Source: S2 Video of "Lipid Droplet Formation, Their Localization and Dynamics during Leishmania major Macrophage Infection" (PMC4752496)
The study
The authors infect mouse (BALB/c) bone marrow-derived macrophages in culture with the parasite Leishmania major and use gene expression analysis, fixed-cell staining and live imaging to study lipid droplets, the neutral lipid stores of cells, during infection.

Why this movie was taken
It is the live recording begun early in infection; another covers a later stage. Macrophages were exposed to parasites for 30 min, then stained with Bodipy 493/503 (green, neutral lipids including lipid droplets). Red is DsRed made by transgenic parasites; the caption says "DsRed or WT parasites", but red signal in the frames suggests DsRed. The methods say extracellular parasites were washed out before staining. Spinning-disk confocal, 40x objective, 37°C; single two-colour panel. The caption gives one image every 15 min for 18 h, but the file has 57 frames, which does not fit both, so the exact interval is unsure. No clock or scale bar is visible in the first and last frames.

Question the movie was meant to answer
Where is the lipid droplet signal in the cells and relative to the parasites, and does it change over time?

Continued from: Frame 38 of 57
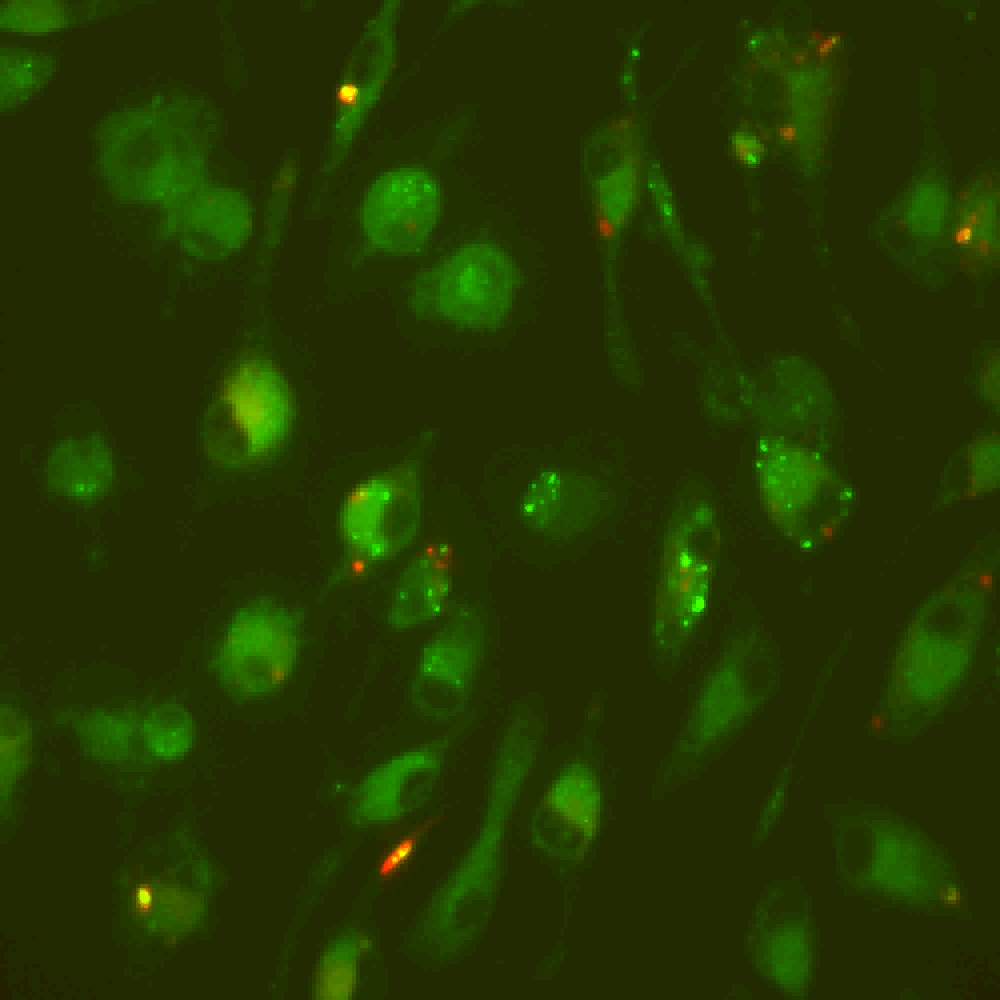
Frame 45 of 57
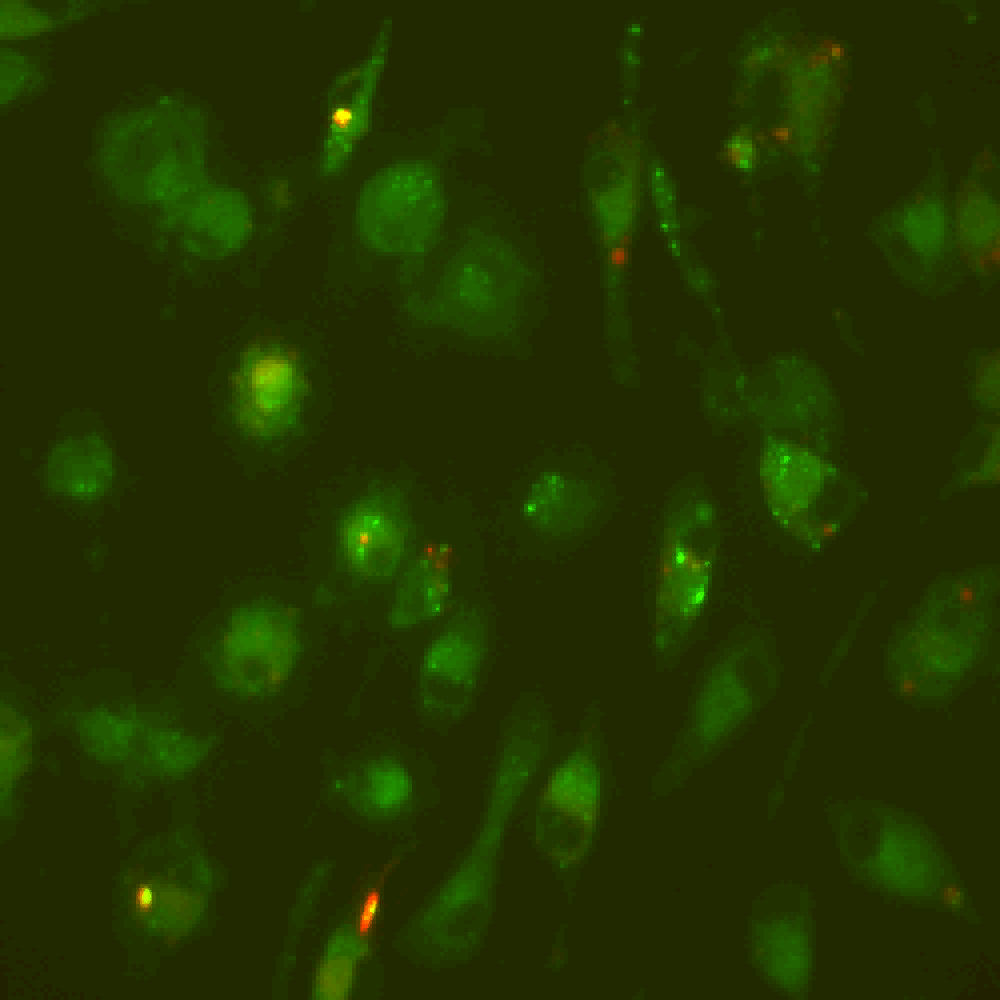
Macrophage movement is giving way to retraction and near-stasis, which is probably stress or injury, perhaps from repeated illumination. The multiply infected macrophage, whose parasites had dispersed into a DsRed haze, pulls in its long process abruptly, leaves a small remnant behind and becomes a rough-edged mound without a nuclear outline, the haze now concentrated in its middle. The doubly infected cell also rounds up, with DsRed now over its centre. Both then hardly change, as do many neighbours. The puncta-bearing sphere has not divided but widens and dims, which weakens my mitosis suggestion.

Parasites are not so still. A very bright DsRed body, with overlapping Bodipy, lies in open space beside the large macrophage near the edge in frame 40 and is gone a frame later, as a free-swimming promastigote would be. The free-looking promastigote also moves, flagellum-like thread trailing and Bodipy signal inside. Other parasites follow host shape: that large macrophage contracts and draws in its spots from both poles. The dim DsRed spots left in the infected neighbour stay fixed.

Droplets persist in the droplet-rich and central macrophages without growth, and fewer bright puncta are detectable across the field. Diffuse Bodipy dims in several cells, through flattening or bleaching, so it does not show lipid consumption.

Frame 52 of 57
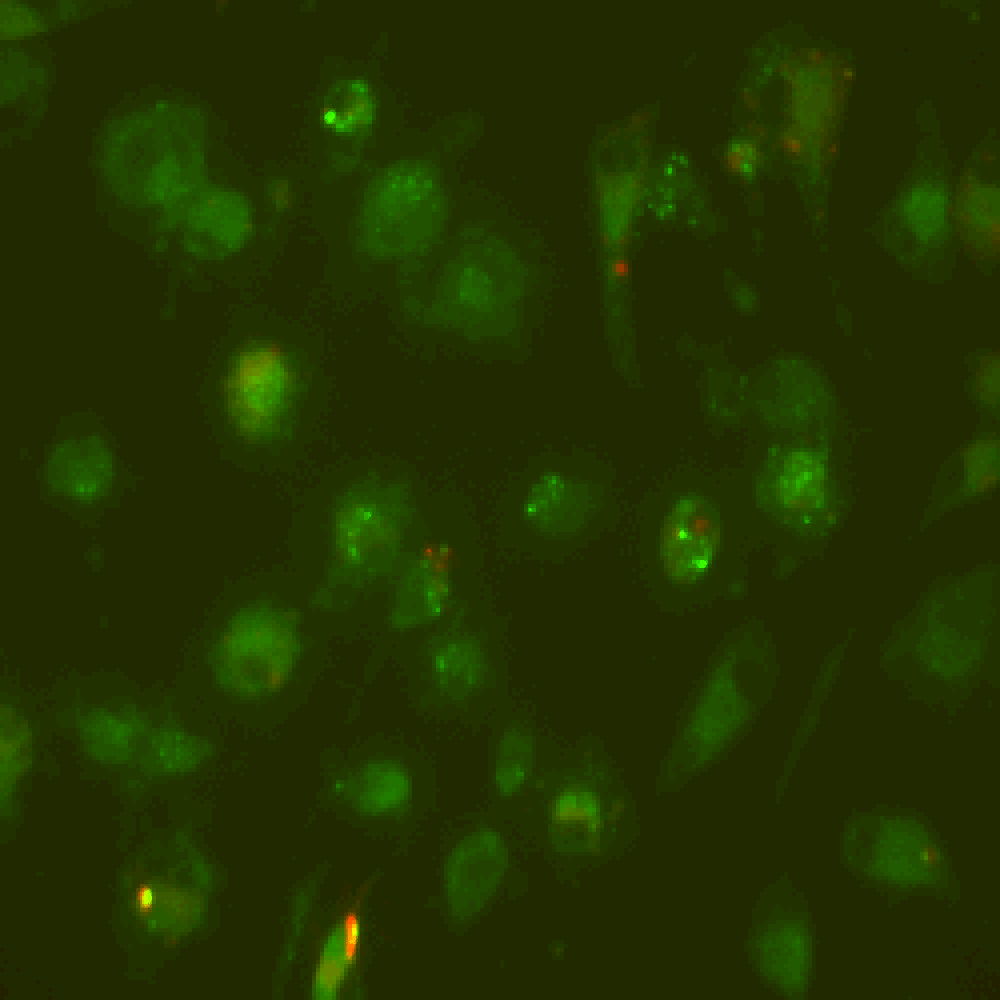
A motile promastigote crosses the culture, appearing beside the long dumbbell-shaped macrophage, then, if it is the same one, near the infected pair, and gone a frame later. Its wavy Bodipy and DsRed tracks lie apart, as expected for a flagellate swimming during successive channel exposures. Bodipy staining therefore belongs to this parasite itself, and it is moving outside host cells, either missed by washing or released.

Host collapse spreads. The droplet-rich cell, the infected macrophage beneath the second-division daughters and a droplet-laden process all contract, packing puncta closer together, so clustering here need not mean lipid synthesis. The dumbbell-shaped cell thins and separates into a nucleated body and a small fragment, more like failed retraction than division because no mitotic rounding preceded it.

DsRed disappears in single-frame steps from three hosts. The large macrophage near the edge loses both spots at once as its Bodipy dims and its outline broadens, so host rupture or a depth shift is likely. The doubly infected cell loses its central spot but keeps droplets. In the rounded slender cell, about three quarters of the DsRed goes within one frame while the Bodipy-bright spot that had travelled with the parasite remains, so sudden parasite leakage fits better than departure. Bleaching would be gradual and cannot explain these steps.

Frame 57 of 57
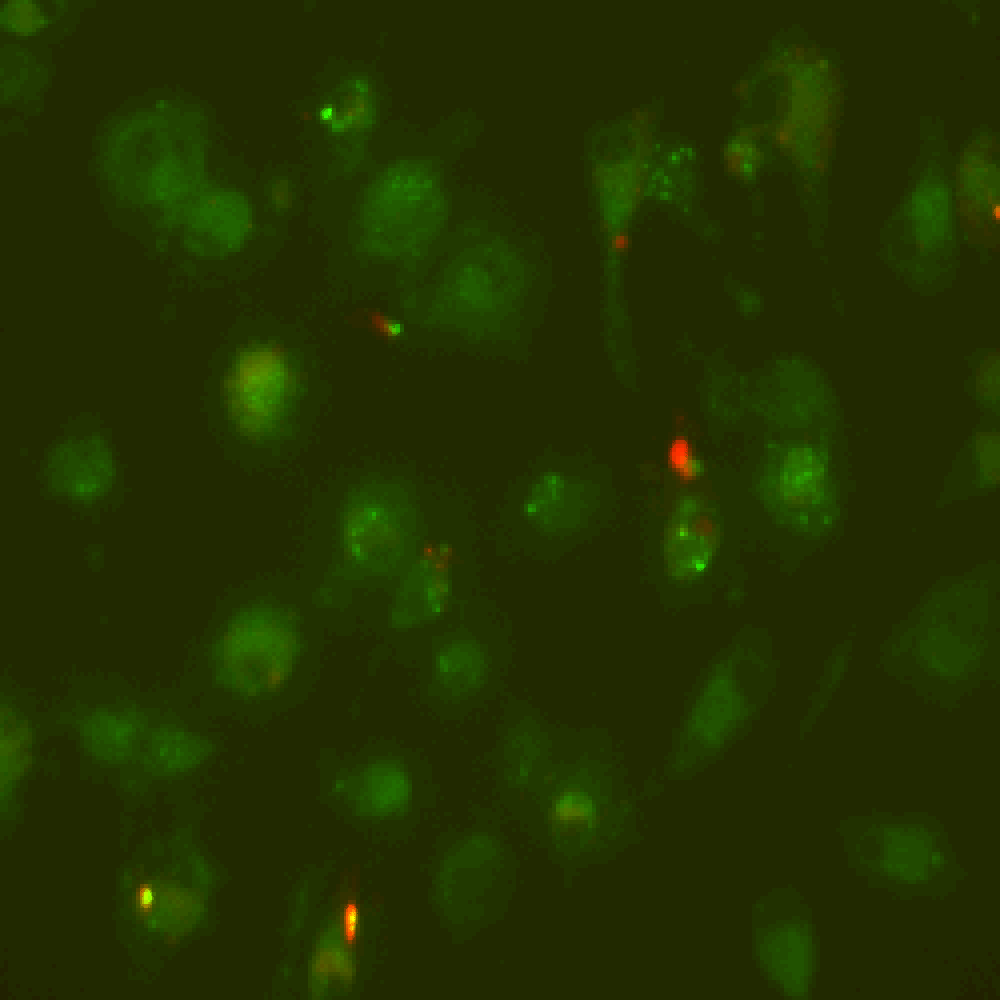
Motile parasites remain active while most macrophages scarcely move. DsRed bodies appear suddenly beside the infected macrophage in the corner of the field, on one side and then more blurred on the other, and later in open space between cells and above the droplet-rich cell; the last two are present together, so at least two are moving freely. Two compact Bodipy bodies also show for frame 56 alone, when the DsRed image repeats the previous frame, and are probably swimmers too. Where both channels are live, Bodipy is mostly displaced from DsRed, as swimming between exposures would produce, again supporting lipid within promastigotes.

The corner macrophage loses its marginal DsRed spot as the swimmer passes but keeps a small Bodipy punctum there. Escape, death or depth change are all possible, and a swimmer nearby does not identify the cause. Two rounded macrophages dim and lose definition, probably through injury, flattening or defocus.

Host puncta persist in places, including in cells without detectable DsRed, but fewer can be detected as Bodipy dims. Two other parasites retain strong Bodipy overlap. The movie therefore supports separate host-droplet and parasite-lipid pools, with modest early host changes, no consistent recruitment of droplets to parasites, and breakdown of some parasites inside their hosts.

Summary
Macrophages store neutral lipid in droplets, and *Leishmania* carries lipid of its own. Bodipy labels both, and also stains host membranes diffusely. The interval is unsure, so times assume 15–19 min per frame. DsRed repeats the previous image in frames 2, 24, 39 and 56, where parasite positions cannot be read.

At the start, most macrophages have diffuse Bodipy and few puncta; one infected cell is packed with them. Two macrophages divide, by frame 7 (about 1.5–2 h) and frame 14 (3–4 h). Over the same hours, compact DsRed parasites fade into a cytoplasmic haze in at least two hosts (frames 3–19), which points to parasite breakdown. Fine puncta become clearer in several cells. In the droplet-rich cell, many small puncta give way to fewer, brighter clumps. Host migration and retraction repeatedly change which droplets lie beside which parasites.

From about frame 38 (9–12 h), hosts increasingly retract, round up and become nearly still, probably from stress or light damage. DsRed vanishes abruptly from several cells (frames 38–55), and diffuse Bodipy dims, yet motile promastigotes swim by at frames 40 and 50–57 (10–18 h).

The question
Partly answered. Bodipy signal lies diffusely around nuclei, in puncta scattered or clustered in host cytoplasm, and on some parasites. Outside the droplet-rich cell, bright puncta away from DsRed rise from about 55 in the field (frames 1–5) to about 100 (frames 20–31), then fall to about 30 at the end as Bodipy dims, so late loss of droplets cannot be told from bleaching, flattening or defocus. A broad macrophage that never shows DsRed also gains puncta (frames 5–12), so a parasite in the same cell is not required. No consistent gathering at parasites appears; host movement explains many changes in proximity (frames 16–27). Lipid within parasites is best supported by the free-looking promastigote (frames 14–32) and by swimmers with displaced Bodipy and DsRed (frames 50–57), and the authors' fixed-cell rendering shows Bodipy within a parasite outline. One plane, possible focus drift, late host decline and no uninfected control prevent attributing droplet changes to infection.

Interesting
1. Some parasites seem to break down inside hosts within about 4–6 h. In the multiply infected macrophage, spot-bound DsRed falls to a tenth between frames 3 and 14 while the cell's total DsRed is unchanged; a second host shows the same by frame 19, with modest loss of total. The redistribution is clear; digestion, rupture or leakage is not resolved. Test: z-stacks with a lysosome marker and a parasite viability reporter. The later single-frame DsRed losses (frames 38–55) may have another cause, such as departure or host rupture.

2. Host division may share parasites unequally. In both divisions (frames 7 and 14) the faint DsRed spot stays with one daughter, which could leave the other uninfected. The divisions are clear, but two cases and uncertain internalization make this weak. Test: image z-stacks with a label for outside parasites and count parasites per daughter.

3. Droplets coarsen. The droplet-rich cell goes from about 22 bright puncta (frames 3–6) to about 8 (frames 19–32) while its total Bodipy falls by roughly a quarter, suggesting clustering, fusion or lipid transfer rather than synthesis. The rearrangement is fairly sure, the mechanism unknown. Test: high-resolution imaging with a droplet-coat marker and labelled fatty acid, in infected and uninfected cells.

